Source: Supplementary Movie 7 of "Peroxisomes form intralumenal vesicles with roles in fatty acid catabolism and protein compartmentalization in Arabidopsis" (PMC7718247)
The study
The authors use fluorescent reporters that label the membrane and the lumen of peroxisomes at the same time, and image living Arabidopsis seedlings by confocal microscopy to study how peroxisome membranes are organised and how they behave.

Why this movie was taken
It is the low-magnification, long-term time-lapse, showing many peroxisomes in one field. A cotyledon from a 4-day-old light-grown seedling, in an otherwise wild-type background, was removed and kept under a slab of agar. Green is mNeonGreen-mPTS-PEX26, a peroxisome membrane reporter; magenta is mRuby3-PTS1, a peroxisome lumen reporter; overlap looks white. Each frame is a projection of a scanning confocal z-stack of epidermal cells (20x objective), taken every 15 min. The printed clock runs from 00:00 to 09:45 hours. Single panel; scale bar 20 µm. The white box marks a region shown in a figure of the paper.

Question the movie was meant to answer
Do the size of individual peroxisomes and the distribution of the membrane and lumen reporters in them change over several hours, and if so, how?

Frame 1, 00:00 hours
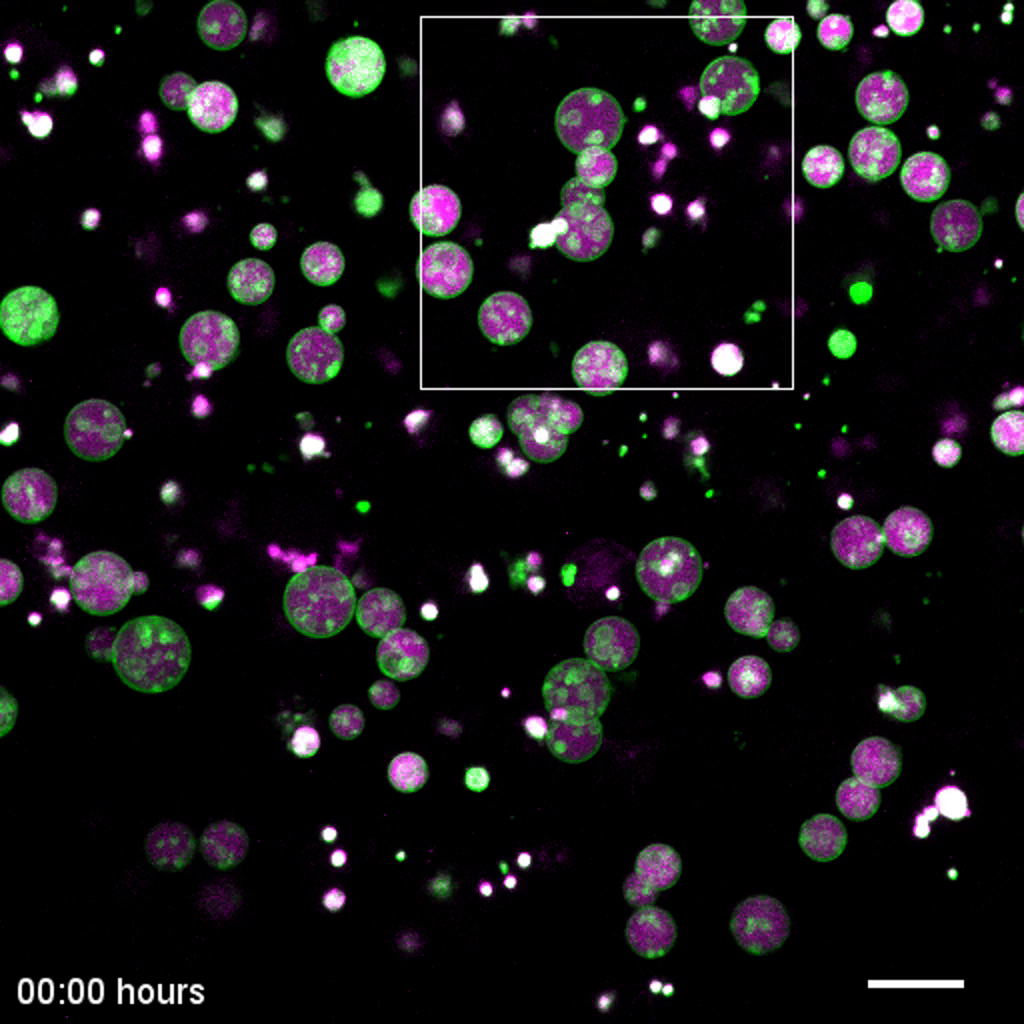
These are peroxisomes in epidermal cells of an Arabidopsis cotyledon, the seedling organ that stores oil. Each has a single boundary membrane, reported by mNeonGreen-mPTS-PEX26, around an enzyme-rich lumen, reported by mRuby3-PTS1, which enters through the PTS1 import pathway. In young seedlings, peroxisomes take up fatty acids released from oil bodies and β-oxidise them to fuel growth until photosynthesis takes over. At 4 days in light, that reserve is probably largely spent, so the time-lapse may follow peroxisomes leaving their oil-burning state.

At the start, the population is strikingly mixed. Many peroxisomes are swollen spheres about 8-16 µm across, far larger than the roughly 1 µm typical of plant peroxisomes, while others are compact and only a few micrometres wide. The large ones have a membrane rim, but the membrane reporter also forms rings and patches within their outlines. Complete rings suggest vesicles inside the lumen, although projection can overlay surface membrane or neighbouring organelles. Reporter proportions vary too: a few bodies are dominated by membrane reporter, while some small ones are rich in lumen reporter, so membrane and matrix content differ between peroxisomes. Several large ones touch, but one frame cannot show whether they are fusing, dividing or merely adjacent.

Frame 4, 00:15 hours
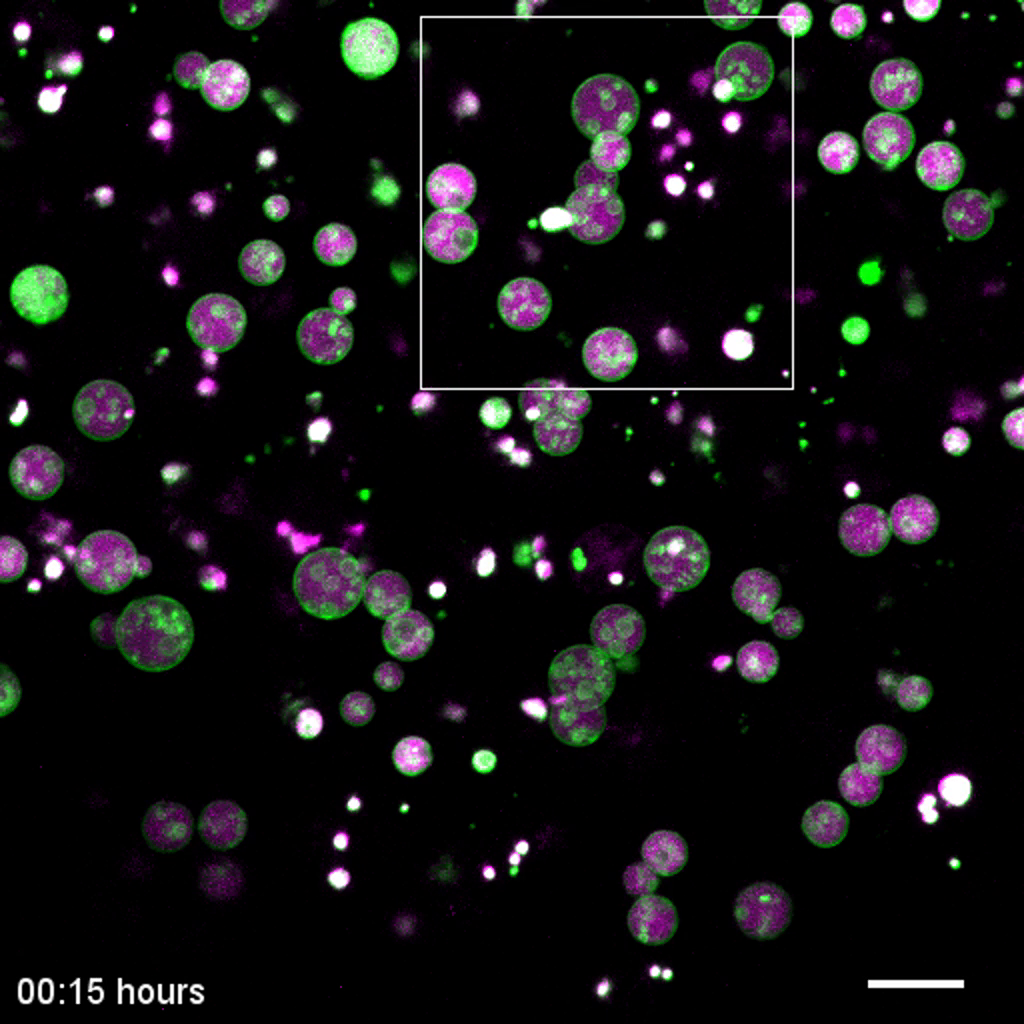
The large peroxisomes keep their size within measurement error over these 15 minutes, but their internal membranes rearrange. In one, a dense patch of membrane reporter against the rim is gone, and another patch lies about a quarter-turn round from it; in several others, rings and patches change position inside an unchanged outline. This supports vesicles or membrane clusters that are mobile in a fluid lumen, rather than fixed partitions, although rolling of the whole organelle could also relocate patches attached to its surface.

Most large peroxisomes keep their neighbours while the tissue shifts as a whole, so they are probably loosely confined in the thin cytoplasm beside the vacuole. Two that were slightly apart have come into contact, and existing groups stay together with separate outlines. Contact is therefore not leading to visible fusion on this timescale. The membrane-rich and lumen-rich bodies remain distinct, which also argues against rapid mixing of contents between peroxisomes.

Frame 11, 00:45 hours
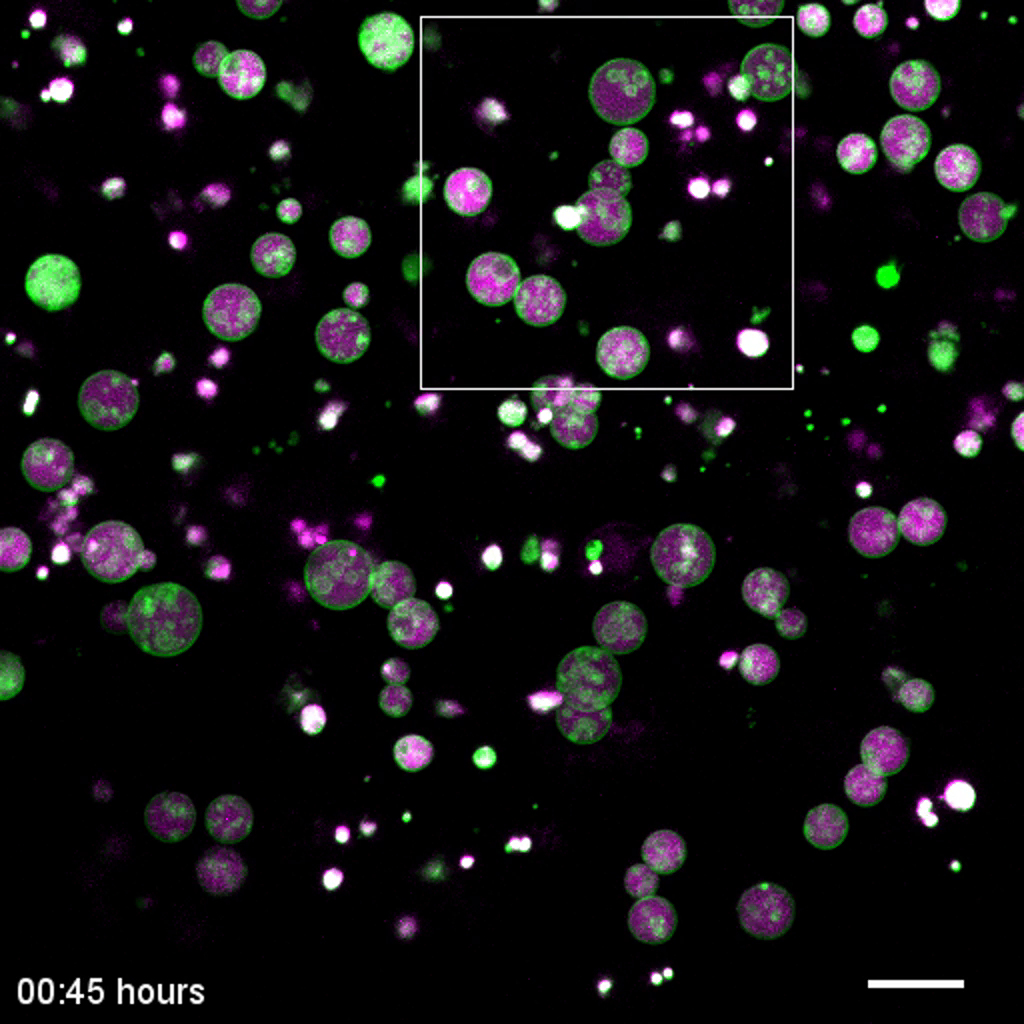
The large peroxisomes touch without committing to fusion: they can part intact and take new neighbours. In a touching pair, one peroxisome broke away within the first 15 minutes, moved about 11 µm relative to the surrounding tissue and came to rest against another, then stayed there through the next interval. A large peroxisome also came off the end of a chain, while two smaller ones met. These short relocations between pauses probably reflect myosin-driven cytoplasmic streaming; in tobacco-family leaf cells peroxisomes stream at about 0.6-1.5 µm per second (PMC4591342), so sampling every 15 minutes hides the actual speed.

The relocated peroxisome keeps one large internal compartment, ringed by membrane reporter and poor in lumen reporter, which changes position inside it. Persistence through the move favours an enclosed vesicle over a chance overlap with a neighbour. Its contents differ from the matrix, as expected if boundary membrane had budded inward around cytosol, but no budding is visible.

The clearly outlined large peroxisomes are already about 3% narrower than at 00:00. That is tiny for any one of them, but nearly all change in the same direction, so a slow shrinkage has probably begun.

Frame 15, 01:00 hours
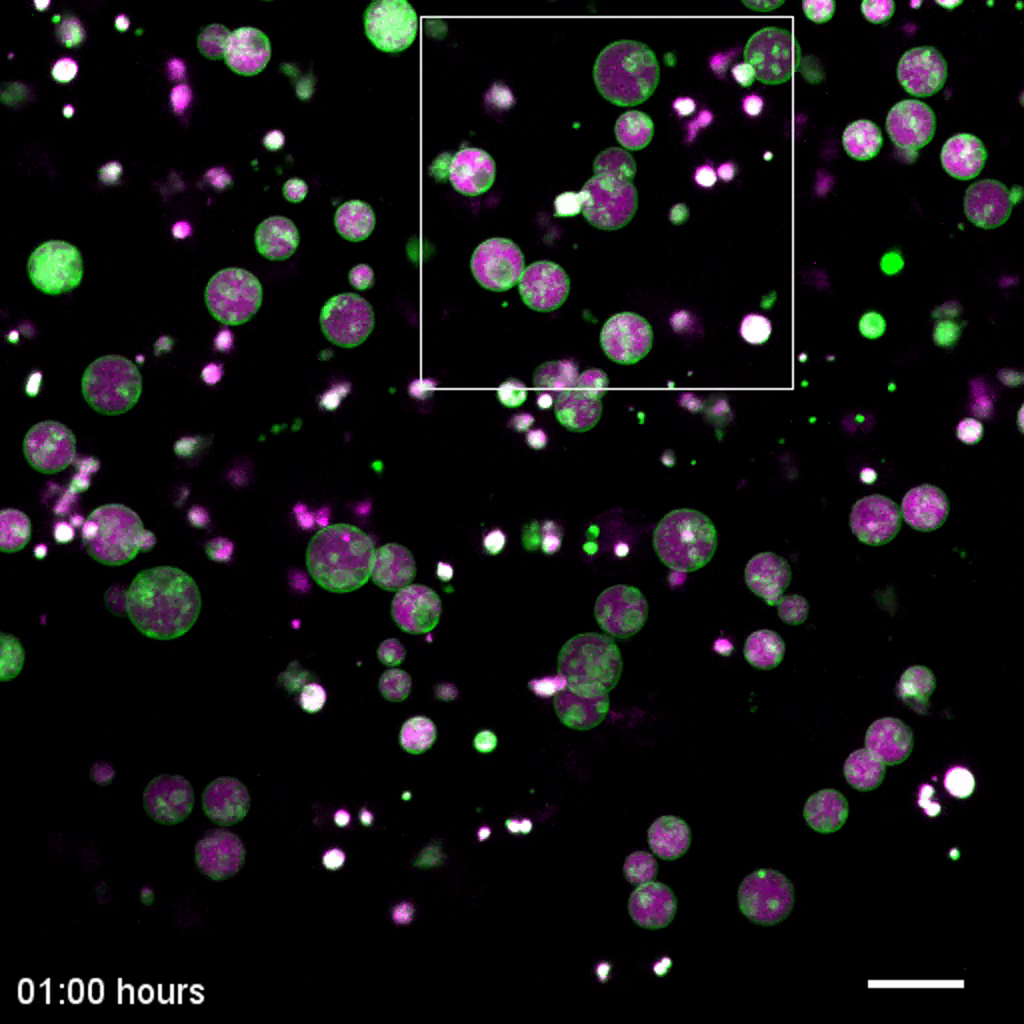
The large peroxisomes keep their partners while membrane inside them keeps moving; their slow narrowing, now about 5% since the start, is too gradual to see within one interval. In the peroxisome that relocated earlier, the big compartment poor in lumen reporter shifts from near the rim to a more central position. It keeps its membrane outline, which strengthens the case for a persistent enclosed vesicle. A nearby, previously separate peroxisome now shows a similar lumen-poor region at one edge. Projection could have hidden this at 00:45, so it need not be newly formed. One of the largest peroxisomes also rearranges its rings, yet a small spot rich in lumen reporter stays at almost the same place, so its contents are not simply rolling together as a rigid ball.

Smaller bodies are more mobile: a membrane-rich one moves about 4 µm to meet that nearby peroxisome, and two touching compact ones part. A membrane-rich body that looked elongated now appears as two spots, which could mean division or just separation of neighbours. Still, there is no clear fusion or reporter exchange.

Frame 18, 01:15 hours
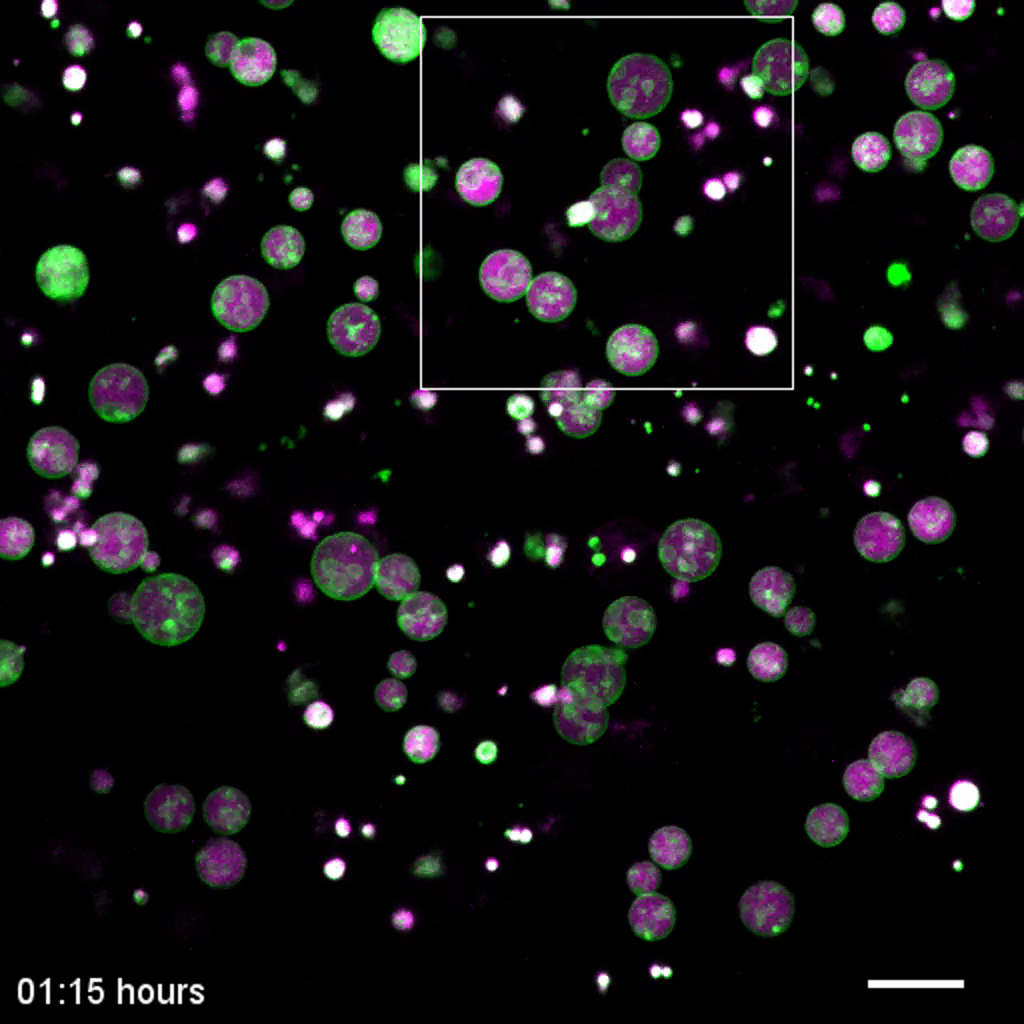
The membranes inside the large peroxisomes keep rearranging while their outer size changes too little in 15 minutes to see. In the large peroxisome at the top of the boxed region, patches once near one side are replaced by small rings closer to the middle. Another, next to a touching pair, now has a fairly complete ring near its centre where its lumen-poor area had been closer to the edge. These changes fit vesicles moving within the lumen. In a third, membrane reporter gathers into a branched central patch, perhaps from vesicles clustering. The big compartment followed earlier is harder to make out; it may have reoriented or been overlain in projection, so this is not evidence that it broke down.

Contacts remain reversible. A membrane-rich body touching a large peroxisome separates by about 6 µm relative to the tissue, and the large partner keeps its outline. Bodies with almost only membrane reporter remain lumen-poor, so no import or mixing is evident yet.

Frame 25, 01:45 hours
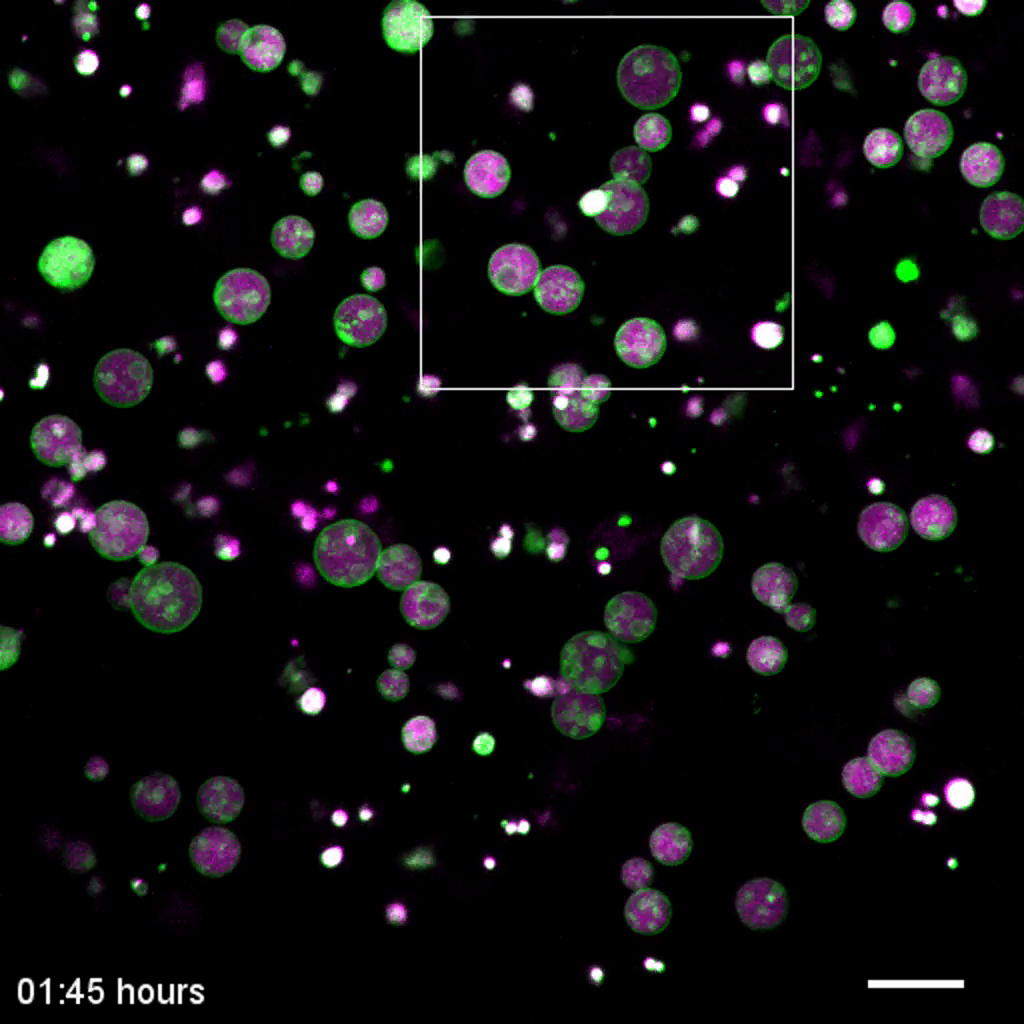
The large peroxisomes go on narrowing almost imperceptibly, about 7% in diameter since the start, while their internal membranes regroup within 15 minutes, so clustering inside them looks reversible. In one outside the box, the branched central patch noted at 01:15 is gone by 01:30, when membrane reporter lies along the rim with a small ring inside; by 01:45 it has gathered on a different side. In its neighbour, a dense rim patch gives way to separate rings that keep moving. Such patches are therefore probably crowded vesicles pressed against the boundary membrane rather than fixed domains, although rotation and projection may contribute. The lumen-rich spot in one of the largest peroxisomes persists, perhaps as a dense matrix aggregate.

Two touching membrane-rich bodies stay together until 01:30, then part by several micrometres, while most chains of large peroxisomes hold without fusing. A peroxisome appearing near a group of three was more likely carried in from another depth than newly formed.

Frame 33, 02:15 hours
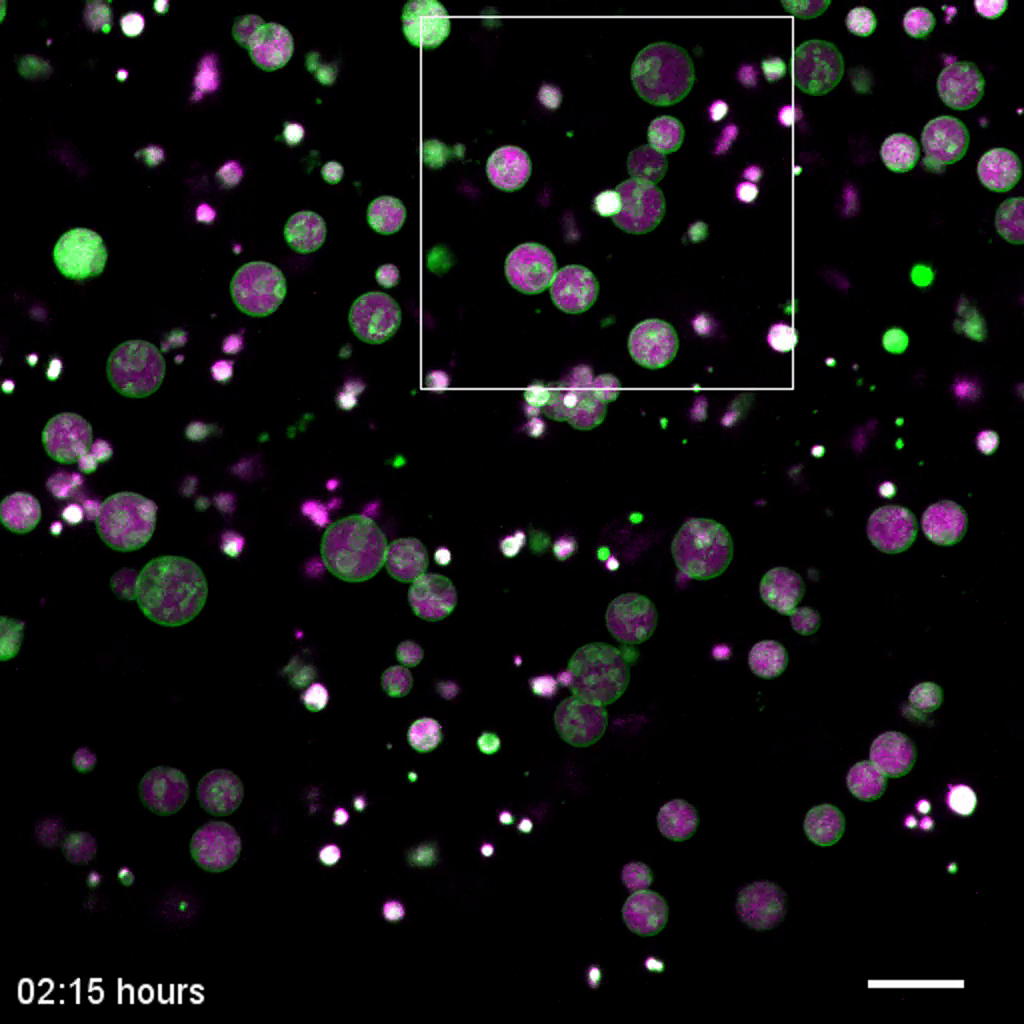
The large peroxisomes keep shrinking slowly, now about 8% narrower than at the start, while the compartments inside them shift. In one of the touching pair inside the box, a round, lumen-poor compartment stays near the far rim until 02:00, then lies near the centre by 02:15. It keeps its membrane outline as its host stays in contact with its partner, further evidence for an enclosed, mobile vesicle. In another, outside the box, a dense streak of membrane reporter lasts until 02:00 but breaks into looser patches by 02:15, so clusters can last 15 minutes or more before dispersing.

The lumen-rich spot followed in one of the largest peroxisomes is no longer distinguishable by 02:15, which weakens the aggregate idea; it may have been a small overlying peroxisome that left.

Contacts keep turning over without visible fusion: one large peroxisome leaves a chain of three by 02:00, moving about 5 µm off, while another joins the crowded group beside the box, probably from another depth. Membrane-rich bodies remain lumen-poor.

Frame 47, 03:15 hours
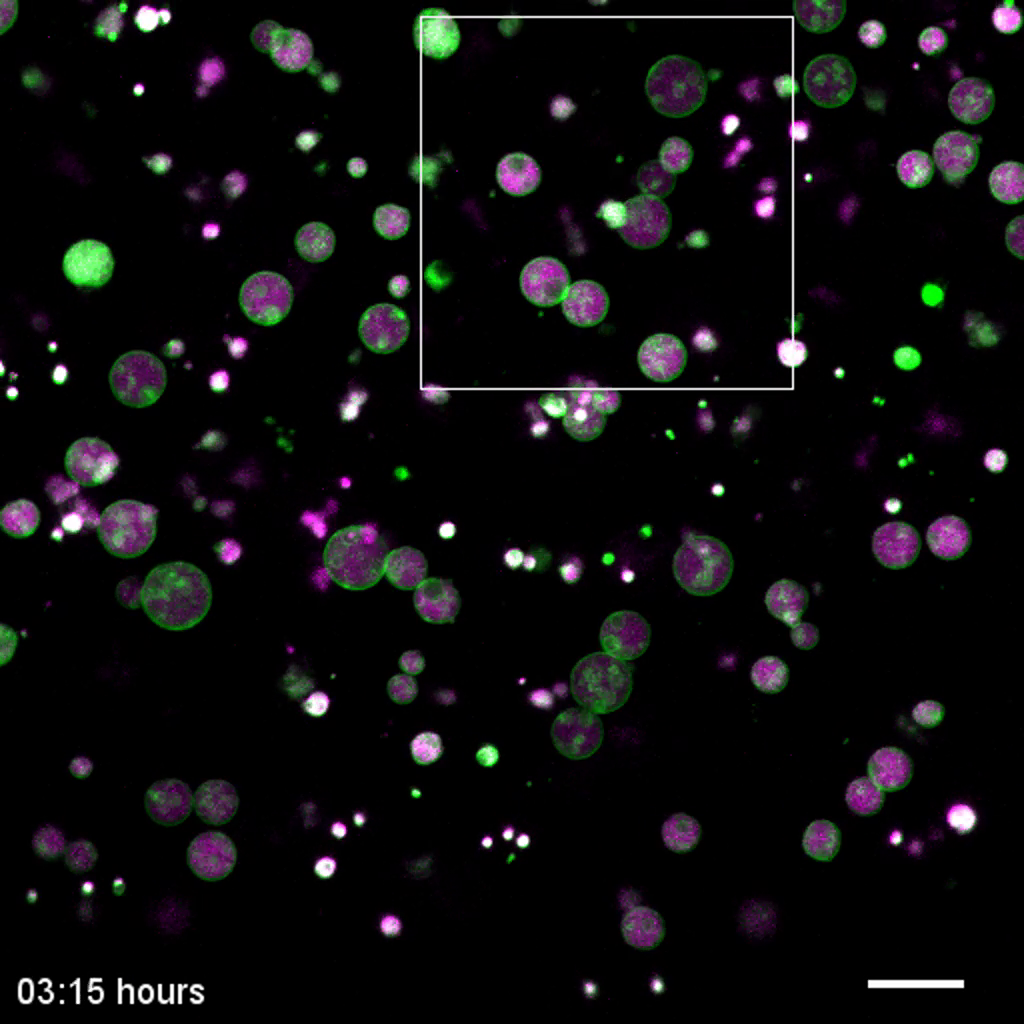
The internal compartments keep circulating while their host peroxisomes stay intact. In the touching pair inside the box, the large lumen-poor compartment moves from the centre to one side, then another, back to the centre, and finally against the contact with the partner. The host keeps its place and round shape, so the compartment is probably a vesicle carried around in a fluid lumen. The lone large peroxisome nearby, which showed a lumen-poor region at 01:00, shows one plainly again from 02:45 on, so it probably holds a persistent vesicle too. Membrane reporter beside a chain of smaller peroxisomes stays concentrated in one attached body for the whole hour, arguing against membrane mixing through contact.

Contacts form as well as break. In the central chain, two large peroxisomes overlap in projection at 02:45, then separate to edge contact, while a third moves about 5 µm away and back to touch them by 03:15.

Outer diameters fall about 2% more in this hour and are now roughly 10% below their starting values in nearly every clearly outlined large peroxisome. This is real shrinkage, equal to about a quarter of the volume if they are spheres.

